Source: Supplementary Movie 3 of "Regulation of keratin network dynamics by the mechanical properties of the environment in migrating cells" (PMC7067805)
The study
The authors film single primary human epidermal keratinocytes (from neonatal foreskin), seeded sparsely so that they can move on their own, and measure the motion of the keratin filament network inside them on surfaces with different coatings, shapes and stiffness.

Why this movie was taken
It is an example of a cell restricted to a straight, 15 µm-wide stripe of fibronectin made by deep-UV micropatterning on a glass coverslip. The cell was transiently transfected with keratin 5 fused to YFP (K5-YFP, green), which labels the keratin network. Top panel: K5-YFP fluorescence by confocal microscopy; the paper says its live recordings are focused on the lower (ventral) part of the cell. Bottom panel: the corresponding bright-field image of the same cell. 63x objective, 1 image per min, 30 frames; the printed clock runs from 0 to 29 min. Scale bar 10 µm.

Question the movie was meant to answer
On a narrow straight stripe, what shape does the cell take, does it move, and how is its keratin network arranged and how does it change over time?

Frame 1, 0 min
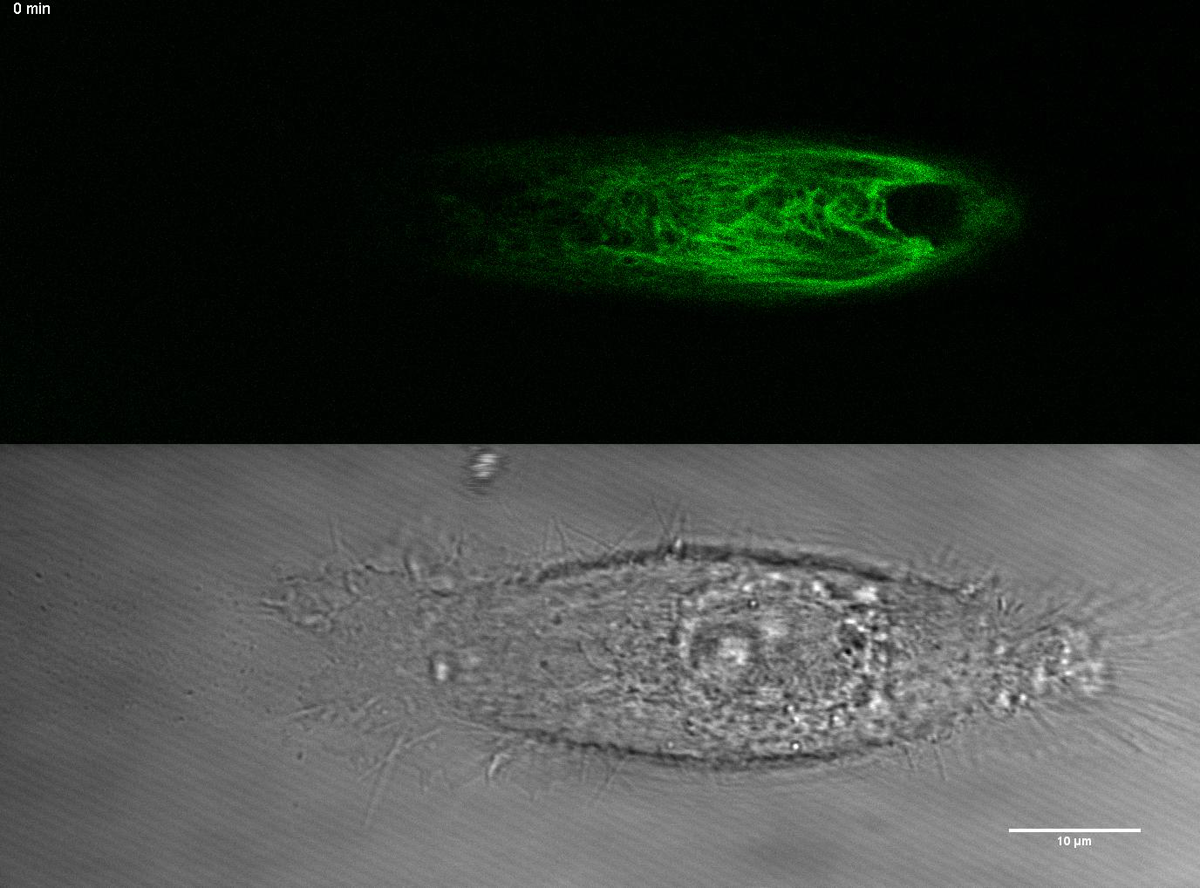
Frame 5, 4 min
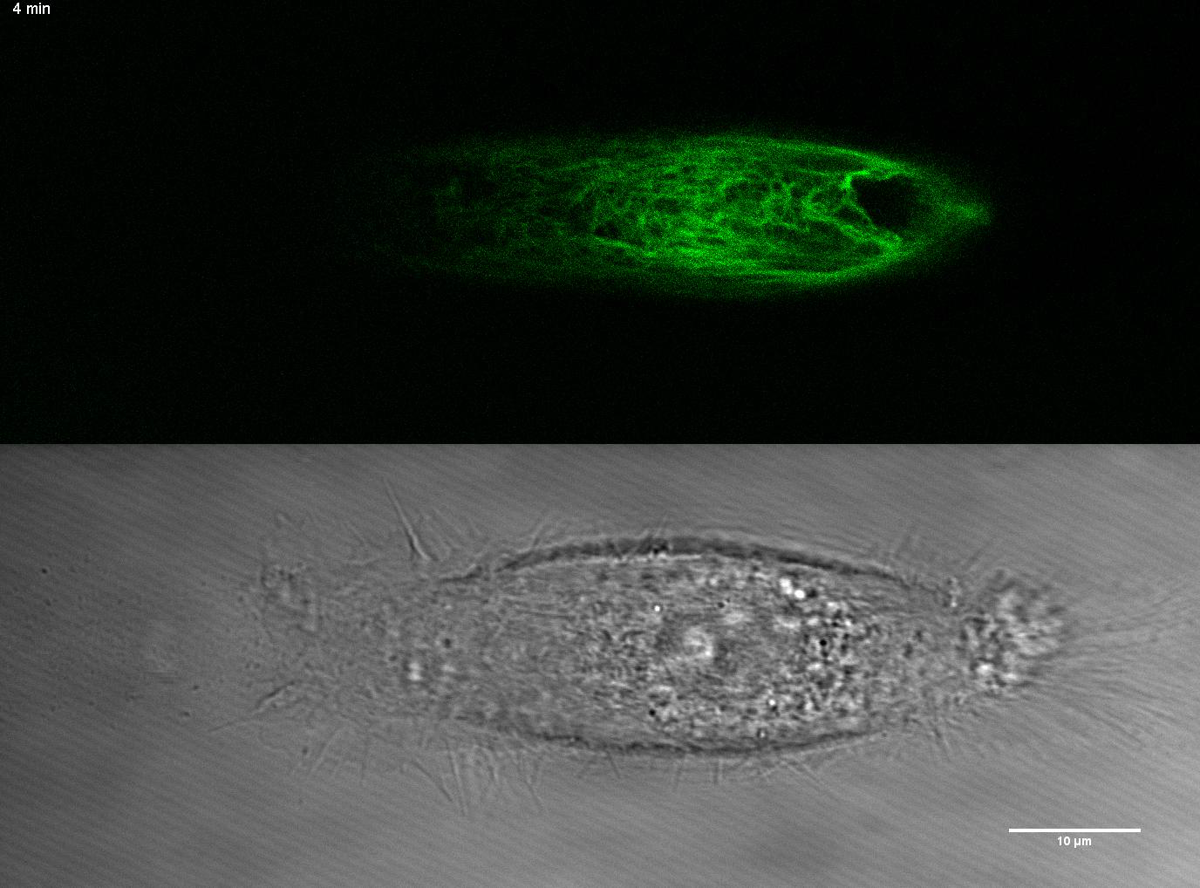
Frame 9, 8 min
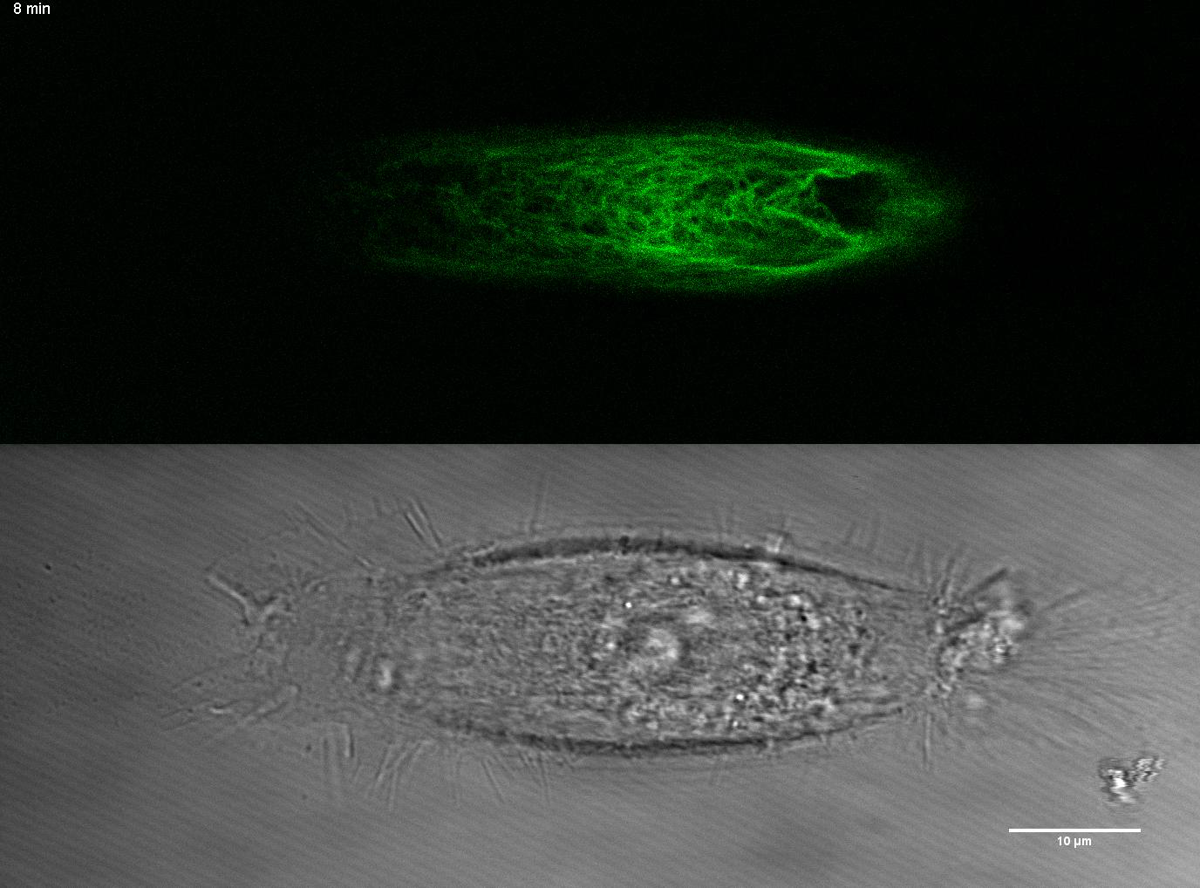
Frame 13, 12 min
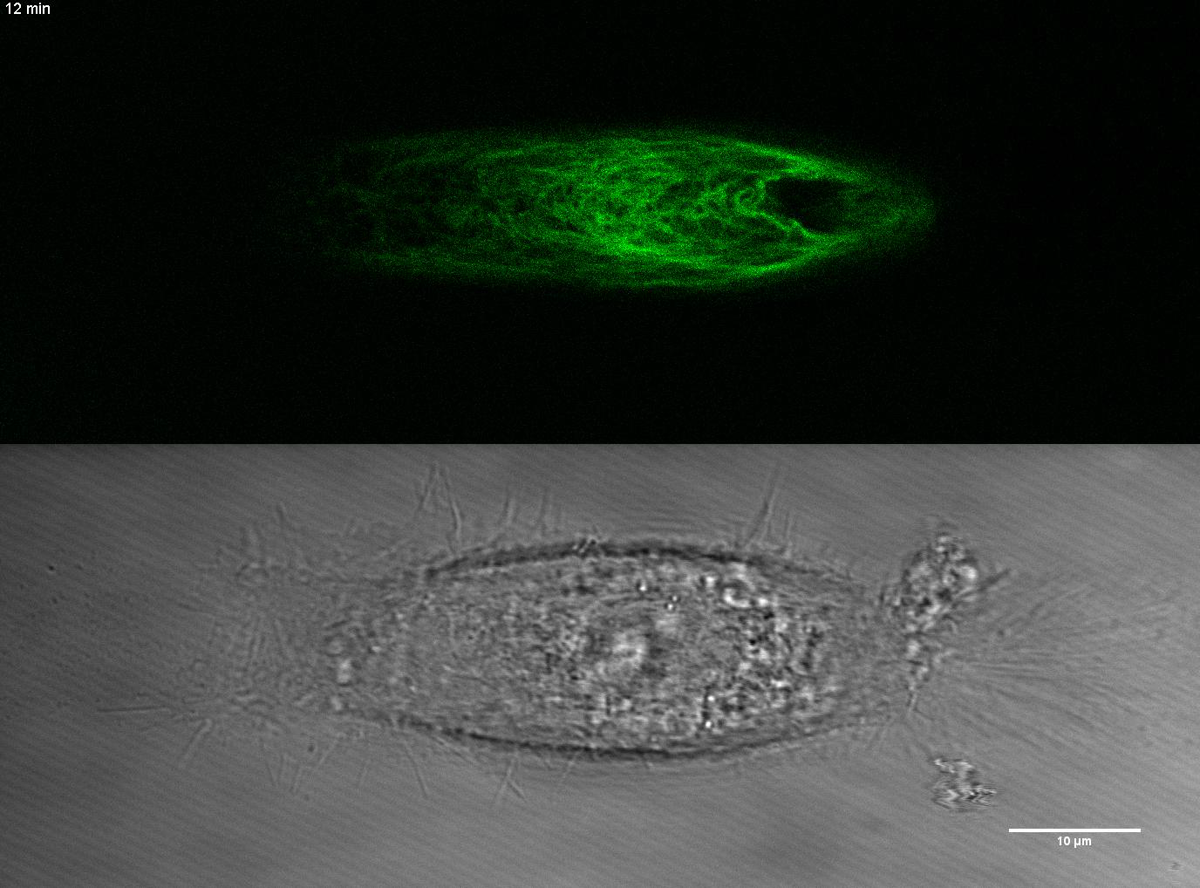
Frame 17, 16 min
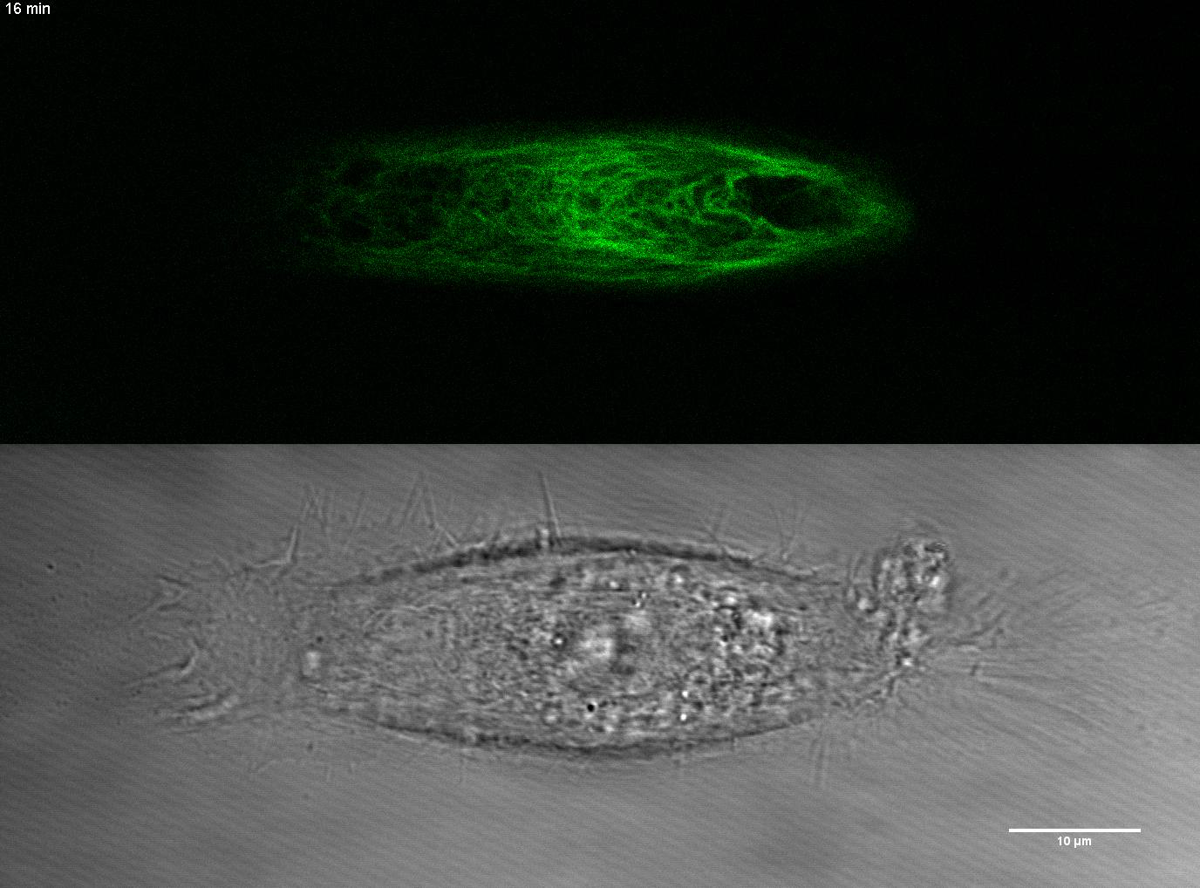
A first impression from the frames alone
An organelle-like body moves with the cell at the lamella base while the filmed keratin in this region stays on the coverslip. Seen: a small oval body at the lamella base is recognisable in most bright-field frames. It stays roughly 22-24 µm ahead of the nucleolus (contact-sheet estimate), so it advances with the cell. The notes measure front keratin at nearly zero speed over the same coverslip. Inference: the front cytoplasm may shear, with a ventral keratin layer held to the substrate and organelles above it carried forward. A macropinosome made by the ruffles would normally be expected to move inward, so a body held at the lamella base for about half an hour needs another explanation, such as a keratin boundary that stops it or a fold of the dorsal surface. I cannot prove it is the same object in every frame.

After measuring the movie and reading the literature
Tiny body rides forward past stationary keratin
In two of three crawling human skin cells examined, one small body ahead of the nucleus travelled forward at the nucleus's average speed for half an hour, while the keratin filmed around it stayed almost still on the glass; in the third cell the body followed drifted inward instead.

No depth, adhesion or organelle marker was recorded, so where the body lies, what holds the keratin and what the body is remain untested. What can be tested is motion.

A crawling keratinocyte must carry its contents forward while gripping the glass. In the main movie one compact spot, about 0.8 by 1.4 µm, was found again blindly in 30 of 30 frames. It stayed 21.7 ± 0.5 µm ahead of the nucleolus and moved 15.0 µm against 16.0 µm. The K5 pattern in a window following it moved about 2 px rearward in three minutes while the body moved about 20 px forward. The same measure recovers strong motion near the nucleus and nothing in empty background, and kymographs show the crossing directly. The observation is confirmed.

The keratin gradient, moving at the nucleus and nearly still at the front, appears in 3 of 3 cells measured. The travelling body appears in 2 of 3: Movie 1 has a round one at 0.63 µm/min beside a nucleus at 0.66, with zero shift of keratin around it, although it drifts sideways and nearly stops at the end. The body followed in Movie 2 drifted inward, close to still on the glass, with a break in its track. One body per cell, chosen by eye, cannot give a rule.

The interpretation is partly supported. Two structures moving differently in one region is seen; shear between heights is inferred. With the body masked, front bright-field texture gave weak, conflicting shifts, so bulk cytoplasm motion is not shown. A keratin boundary as a stop is disfavoured, because keratin at the body's position thickened fourfold without moving it, but the faintest keratin edge kept a roughly constant lead over the body, so it is not excluded. Body and nucleolus share mean speed, not every step (correlation 0.36). A dorsal fold or attached debris remains possible.

The source paper reports keratin flow in the cell's frame, retrograde at the front and related to migration speed. Near-stationary front keratin is implicit there; the body is not mentioned in what I read. Stripe stills in S6B were not viewed. The nearest paper opened shows leading-edge keratin staying attached at hemidesmosomal clusters in migrating keratinocytes. What is left as new is the body-to-keratin comparison in two cells: a modest new case of a known arrangement. Fast z-stacks of K5, integrin β4 and a vesicle label would settle it.

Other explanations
Identity of the main-movie body (my judgement, sums to 1): intracellular vesicle or droplet 0.55; fold or optical feature of the dorsal step 0.25; debris on the dorsal surface 0.12; successive macropinosomes 0.08.
Fold: would move with the cell by geometry; the compact shape argues mildly against it. The round ringed body of Movie 1 looks more like a vesicle or droplet, but external debris is not excluded there either.
Debris: no rearward drift relative to the cell for 30 min argues against; not excluded.
Successive macropinosomes: 30/30 re-detection without a gap argues against; 1-min sampling cannot exclude replacement. Movie 2's inward drift is what a macropinosome would do.
Separate question, a keratin boundary that stops the body: about 0.15. Against: K5 at the body's position rises from 0.05 to 0.21 of perinuclear level without the body shifting, and no hole or rim is seen there (14.3 against 14.5 and 12.2 at its sides). For, or not excluded: the outermost faint edge stays some 70-90 px ahead of the body (lowest usable threshold; profile at -90 px); only the mid-density contour advances about 50 px relative to the body. A denser inner network as a stop is not tested.
Drift or fixed-pattern artefact: under 0.03 for the relative motion.

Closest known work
Nearest: PMC7924876 (Moch and Leube 2021; opened, section 2.5). Same: in migrating HaCaT scratch-wound cells keratin nucleates at leading-edge integrin β4 clusters and stays attached, which explains substrate-held front keratin. Differs: no body or organelle compared with that keratin. Left as new: the direct comparison, in 2 of 3 single primary keratinocytes, of a body travelling at nuclear speed with near-stationary K5 around it.
PMC7067805 (source; opened): keratin flow in the cell frame; no laboratory-frame comparison with a body in what I read.
PMC11094012 (review; opened as excerpts): organelles are positioned in moving cells; no such keratin comparison in the passages seen.
PMC12849310 (search summary only): surface particles not following retrograde flow in detached Dictyostelium; loose analogue.
PMC6050267 (search summary only): stress-fibre rotation in fish keratocytes; different structure.

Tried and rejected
Bright-field texture as a test of bulk cytoplasm motion: weak and inconsistent between lags. Background phase correlation for drift: failed. Glass debris as drift control: Movie 2 two marks stable within 1-3 px but minimum scores 0.47 and 0.63; Movie 1 one mark stable within about 5 px at score 0.56, the second unusable at 0.23. Simple keratin-boundary stop: disfavoured but not excluded. Movie 2 body track lost near frame 81, score 0.25. Movie 1 body is not rigidly fixed to the nucleus: its sideways offset grows from 11.4 to 15.8 µm and it nearly stops on the glass in the last frames. Bodies in the other movies were chosen by eye, not by a census.

